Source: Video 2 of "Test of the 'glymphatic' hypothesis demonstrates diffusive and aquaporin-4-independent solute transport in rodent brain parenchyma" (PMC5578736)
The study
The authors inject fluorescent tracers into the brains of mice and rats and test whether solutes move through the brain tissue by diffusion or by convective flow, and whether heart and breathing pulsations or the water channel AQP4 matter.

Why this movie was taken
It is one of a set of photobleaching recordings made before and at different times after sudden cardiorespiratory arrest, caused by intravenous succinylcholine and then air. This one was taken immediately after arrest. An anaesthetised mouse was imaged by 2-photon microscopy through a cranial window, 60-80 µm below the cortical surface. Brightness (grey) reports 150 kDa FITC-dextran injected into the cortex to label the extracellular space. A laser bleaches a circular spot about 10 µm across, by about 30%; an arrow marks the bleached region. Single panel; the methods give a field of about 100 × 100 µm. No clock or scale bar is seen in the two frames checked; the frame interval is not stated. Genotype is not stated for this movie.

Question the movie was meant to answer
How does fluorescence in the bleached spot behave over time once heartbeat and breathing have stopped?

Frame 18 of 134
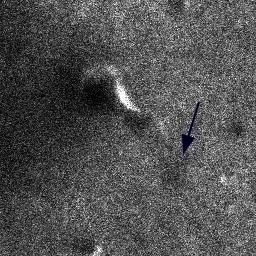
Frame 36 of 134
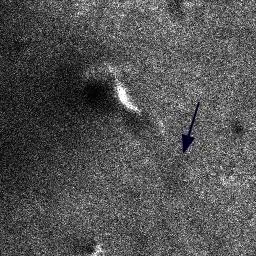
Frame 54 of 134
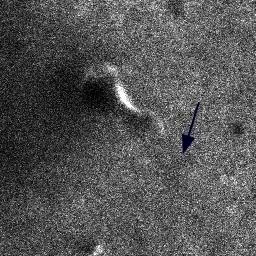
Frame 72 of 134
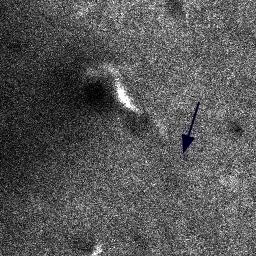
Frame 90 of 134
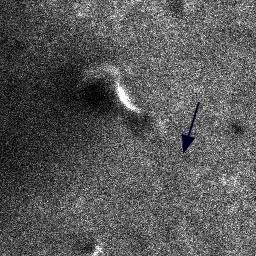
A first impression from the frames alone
The bleached extracellular space refills and spreads in place after heartbeat and breathing stop, at a pace close to the pre-arrest recording. Seen: a soft dim spot appears by frame 15 and fades in place without a displaced dim patch. The earlier notes measured about 29% dimming at frame 15, 12% at frame 54 and about 5% by frame 90, with slight widening around a fixed centre. Established: diffusion needs no pulse or ATP while the gaps stay open, and it predicts fast then slow recovery around a fixed centre. Inference: ongoing pulsation is not needed for exchange of a large dextran over about 10 µm. Time constants of 38 ± 4 frames here and 33 ± 4 before arrest cannot be told apart in one pair, so a modest slowing remains possible. This is the intended result.

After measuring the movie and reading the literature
Bleached brain spot refills normally after heartbeat stops
In one paired set of recordings, a large fluorescent sugar refilled a 10-micrometre bleached spot between mouse brain cells about as fast just after the heart and breathing stopped as before, which the source paper already reports and plots for three mice.

Large dextran fills the narrow gaps between brain cells. The movie asks whether a bleached spot in those gaps still refills once heartbeat and breathing stop. In this recording it does: brightness starts at 0.72 of its former value and returns to 0.95-1.00. The first reader's dimming values hold.

What cannot be tested comes first. There is one recording from just after arrest and one baseline, so the comparison is 1 of 1 pair. Spot size was not varied in tissue, depth was not imaged, and frame times are not stated. The file repeats each image, leaving 45 unique ones. The paper's plots suggest dense then sparse sampling, yet the slow brightening of the field does not change rate as an uneven clock would suggest. I therefore rely on the ratio of half-times, which is 1.03 per image and 1.01 on the inferred clock, with ranges 0.72-1.44 and 0.81-1.28. Twelve choices of region and reference gave 0.87-1.15. The slow case is plainly seen: by images 16-20 the four-minute movie has regained 0.21 of its loss, against 0.65 here and 0.63 before arrest.

The spot shows no clear travel, within about 0.3 µm/s, and artificial drifts were recovered. One axis reads 0.16 ± 0.07 µm/s, about two standard errors, so the limit is weak. Video 3 drifts more, while its tissue moves.

The likely explanation, about 85%, is diffusion through gaps not yet narrowed by swelling. That pulsation is not needed for fast exchange over 10 µm is supported. That flow is absent is not: in a simple model 0.1 µm/s hardly changes the half-time, and 1 µm/s shortens 1.7 s to about 1.5 s.

'Spreads in place' is only part of the picture. The missing signal in the plane about halves before arrest, just after, and at three minutes, though sideways spreading alone would conserve it; at four minutes it is nearly conserved. Dye arriving from above and below would fit, but some reversible dye recovery would too, and neither was tested.

The main result is the source paper's own. Its text reports an unchanged half-time for 2-3 minutes, Figure 4B overlays the curves and Figure 4C gives three mice with p=0.78. Its power was set for a 25% change. A later paper disputes its wider conclusions, but the passages read do not re-test this experiment. Nothing new is claimed.

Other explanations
1. Reversible dye recovery. It would also shrink the in-plane total without widening, as seen. Against: Video 4, same dye, regains only 0.21 of its loss by images 16-20 and keeps its total, so it is at most a minority; bleach depth and tissue state are not matched. About 8% as main cause.
2. Slow convection or pulse-driven mixing beside diffusion. Not excluded as a small part. About 5% for a contribution over 20%.
3. Brightness rise mimicking recovery. It does change the absolute half-time (near doubling without the ring), but not the ratio. Under 3% for the comparison.
4. Tissue motion. In-plane shifts here are at most about 0.1 µm; depth shift is untested. Under 3%.
5. A modest real slowing just after arrest. Open below about 25-30% in this pair; the paper has p=0.78 with 3 mice.

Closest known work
PMC5578736 (source, opened): the same recording, measure and conclusion; nothing in the main finding is left as new.
PMC5144134 (passages opened): models of arterial pulsation; unlikely to drive bulk flow, but can speed para-arterial transport by dispersion. Computational and perivascular, not tissue photobleaching.
PMC6307855 (passages opened): five groups dispute the AQP4 and bulk-flow conclusions and point to pipette injury; the passages seen do not re-test arrest photobleaching.
PMC6626326 (opened, no match for the searched words): commentary on diffusion versus flow.
PMC6048913 (not opened; abstract opening only): network model in which pulses give oscillation without net flow.

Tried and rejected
Time constants in file frames: rejected as true times (repeated images, probably uneven sampling). Gaussian fits after image 26 in Videos 1-3: unstable. Rolled-residual errors: unstable, replaced in a check. Video 3 full-length fit: rejected, field nearly doubles; its first-20-image t1/2 is 1.12 s (0.69-2.07) with plateau 0.91, shorter than the others and poorly constrained. Its drift fit, 0.19 and -0.36 µm/s, goes against a fixed centre there, as does one quadrant reaching 0.98 against 0.88-0.89; tissue moves about 0.3 µm at that time. Video 4 centre also shifts by about 1.4 and 1.9 px late, with tissue shift of 0.1-0.2 µm, so a few tenths of a µm are unexplained. Video 4 half-time: not constrained (5 s or 79 images by clock), so fractional recovery is used. Video 1 quadrants also differ slightly (0.89-0.92).

